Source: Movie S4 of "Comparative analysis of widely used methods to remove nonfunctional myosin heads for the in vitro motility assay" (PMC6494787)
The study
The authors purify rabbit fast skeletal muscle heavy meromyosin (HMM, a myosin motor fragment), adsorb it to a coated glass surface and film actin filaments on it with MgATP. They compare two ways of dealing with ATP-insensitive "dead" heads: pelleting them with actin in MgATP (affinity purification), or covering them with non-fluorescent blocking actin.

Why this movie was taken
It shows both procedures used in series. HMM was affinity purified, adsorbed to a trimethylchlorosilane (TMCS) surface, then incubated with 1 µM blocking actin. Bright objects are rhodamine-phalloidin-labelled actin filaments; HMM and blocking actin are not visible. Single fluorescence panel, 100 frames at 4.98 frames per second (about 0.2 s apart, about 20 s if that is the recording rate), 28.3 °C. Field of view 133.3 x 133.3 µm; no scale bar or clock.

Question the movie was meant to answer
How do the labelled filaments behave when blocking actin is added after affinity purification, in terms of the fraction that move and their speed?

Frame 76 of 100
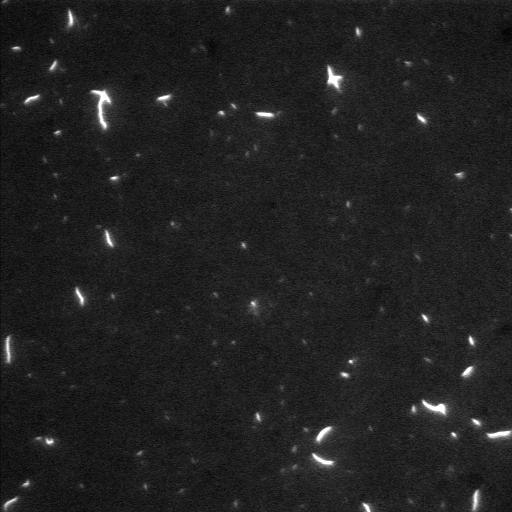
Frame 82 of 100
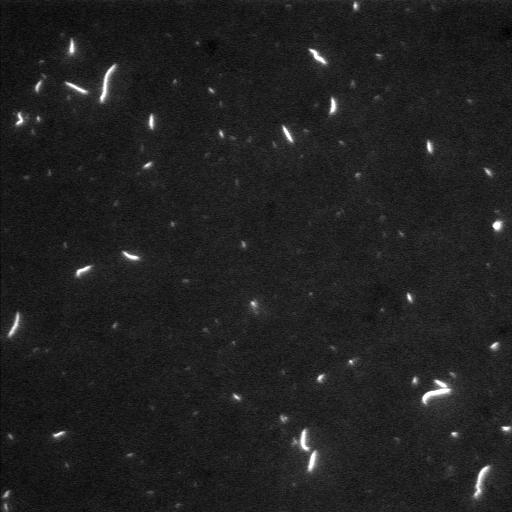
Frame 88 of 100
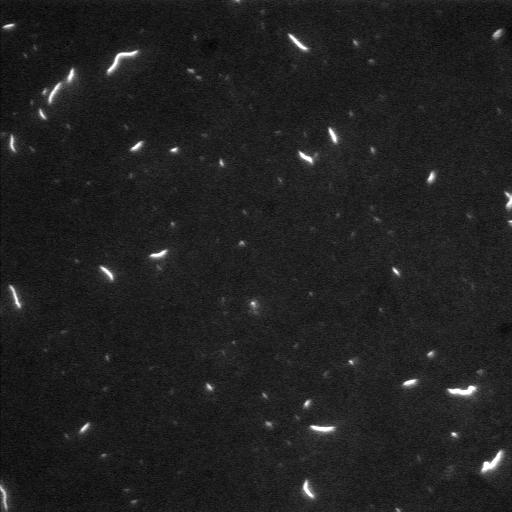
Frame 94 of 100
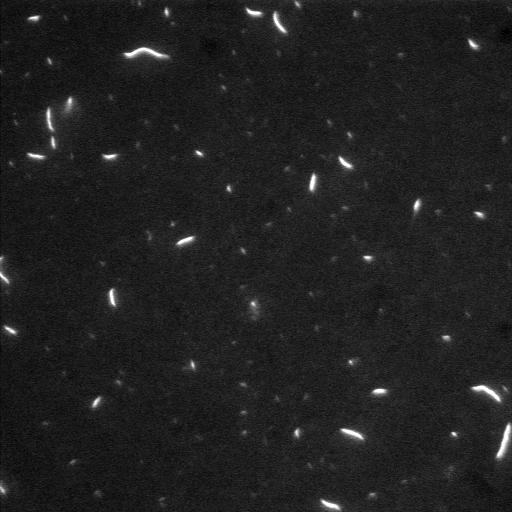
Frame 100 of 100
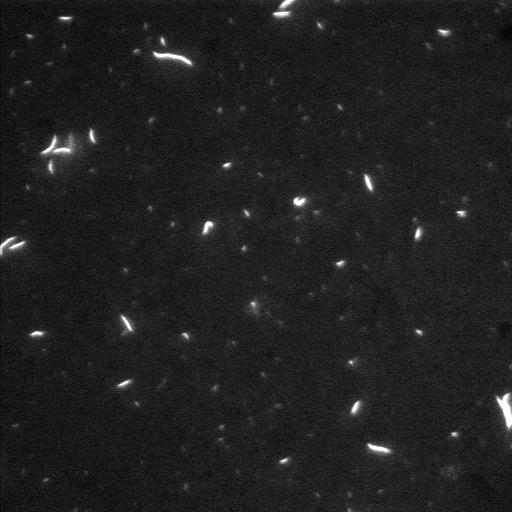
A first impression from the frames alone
A filament with its leading part out of focus holds an unusually straight course and seems to speed up as it lifts off. By eye on the contact sheets, this filament keeps almost the same lateral position from about frame 74 to frame 100 (roughly 35 µm), while neighbours turn repeatedly. From about frame 80 to 94 its rear is sharp and its leading part is fanned or blurred; by frames 97-100 the whole filament is a faint streak. Its advance is about 6-6.5 µm/s while the rear is in focus and about 7.5-8 µm/s over the last 1.2 s. The notes record the lift-off and the final 9 µm, but not the long straight run before it. A freely searching tip usually makes a path wander, so straightness with a raised tip is unexpected. Inference: a few heads near the rear may set the heading, and fewer attached heads may mean less drag from slow or unresponsive ones. That would fit a population speed limited partly by drag. Solution flow or an attached out-of-focus particle could also pull it.

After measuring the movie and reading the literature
A half-lifted actin filament keeps gliding straight
One actin filament whose front was already off the myosin surface glided almost perfectly straight for about 30 µm and then lifted off, its blurred image moving about a third faster for one second; filaments lying flat sometimes go just as straight, and one filament cannot show why the image sped up.

Only one half-lifted filament was found, and neither its tip height nor the forces on it can be measured here. What follows is therefore a description with a judgement.

In this assay a filament normally finds its way with its front: the short free tip jiggles, is caught by the next myosin head, and the rest follows. A filament whose front is off the surface is an instructive accident.

The first reader's description holds. The filament enters at the top around frame 72 and is followed unbroken to frame 100. From about frame 76 its rear is sharp and its front a blurred fan; the sharp part shortens, and by frame 97 the whole is a faint streak. It travels some 33 µm. Over 20 frames its heading stays within 12 degrees, where the median of others is 64, and 0 of 155 independent windows in this movie is as straight. It moves at about 6 µm/s like its neighbours (median 6.34), then at 8.1-8.5 µm/s as it blurs. Others do not speed up then; 11 of 4,224 comparable stretches reach 8 µm/s.

The explanation offered does not follow. If a raised front were what makes a path straight, flat filaments should not match it. Two do: one in this movie (8.2 degrees, 1 of 187 finely stepped windows) and one in MOESM3 (8.3 degrees; it supplies all 3 of 325), measured by the same rear-end method. Against me, those matches need finely stepped windows, and this filament remains the straightest independent case in its movie; a real effect is not excluded. If fewer heads meant less drag, speed should climb as contact shrinks; from frame 75 to 94 it did not. The jump comes with loss of focus, where edges are hard to place. Also against me, the profile hardly changes between frames 97 and 98 and still shifts 7 pixels, so the jump is not purely optical, and what carries the blurred filament on is unknown.

Surface flow is excluded: 282 tracks show no net drift. Blocking actin, which the authors suspect of swarming, did not visibly straighten paths overall: heading correlation is 0.70 here and 0.71 in MOESM3 without it. Methylcellulose is already present.

The paper reports motile fraction and speed (Figs 2, 4) and a model with braking tails (Fig. 8), not this event. The nearest paper opened, PMC8866476, treats steering by the free tip. Of four other movies, two allow a fair search and show no second case.

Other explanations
1. Less drag with fewer or less braking motors, so faster (about 12%). For: the paper's model (Fig. 8; text) puts braking HMM tails on affinity-purified surfaces, and purified speed is below unpurified (Figs 2c, 4b). Against: no rise while the sharp rear shrank; HMM reach is tens of nm, whereas visible blur suggests a much larger height (inference).
2. A few rear heads fix the heading (about 10%). For: 0 of 155 as straight; heading steady while the halo swung. Against: two flat filaments match; halo score does not usefully predict straightness (Spearman -0.16 in main, near 0 in four movies), but that score is weak.
3. 0.64% methylcellulose, already in this assay, hems in the raised front (about 8% as main cause). No movie without it, so untested.
4. Unseen blocking actin guides it. The paper warns that 1 µM blocking actin may swarm and confound random direction changes. Against: heading correlation over 8 frames is 0.70 here and 0.71 in MOESM3, which has no blocking actin; one other straight filament is in MOESM3. About 4%.
5. Flow (about 3%, only above the surface). Mean velocity of 282 moving tracks is (-0.08±0.22, 0.19±0.23) µm/s and headings fill all octants; neighbours at frames 88-100 go up, down and right.
6. Attached particle or pull from the front (about 3%): none seen; a higher one could be missed.
7. Track swap, repeated frames, timing: excluded.

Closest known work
Nearest: PMC8866476 (opened, passages): theory that the free front, freezing in shape as it meets motors, sets path wandering; cites about 10 µm for actin on myosin. Same: steering by the free front. Differs: simulated microtubules on kinesin, front not raised. My rough value for this movie, about 14 µm, is of that order.
PMC5805308 (opened, passages): actin held 11-36 degrees off an HMM surface by an optical trap; force per length falls with angle. Differs: bead-held, no free gliding.
PMC5524339 (opened, passages): actin about two-fold faster with trace strong-binding mutant myosin. Differs: cause is the mutant.
PMC3413815 (opened, passages): review of winding paths and filament stiffness. PMC4995457: title and opening only.
Left as new: only an n = 1 record of a half-lifted filament keeping its heading and then moving on while blurred. 6 searches of open-access titles and abstracts found no such description; Duke 1995 and Vikhorev 2008 were not openable.

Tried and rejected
Flow near the surface, track swap and repeated frames, movie-wide speed change: rejected. Worry that centroid tracking flattered the flat comparisons: re-run with rear-end tracking, result unchanged (8.2 and 8.3 degrees). Halo score: its top MOESM3 hit was an ordinary wandering filament, so it is a weak detector. First defocus search missed the target, discarded. Integrated fluorescence for contour length: unusable, sharp filaments clip and neighbours intrude. Net/path ratio exceeds 1 from end smoothing and is not used. Persistence lengths in a check use 6.3 µm/s for every movie, so only the main value (and MOESM3 roughly) is quoted.

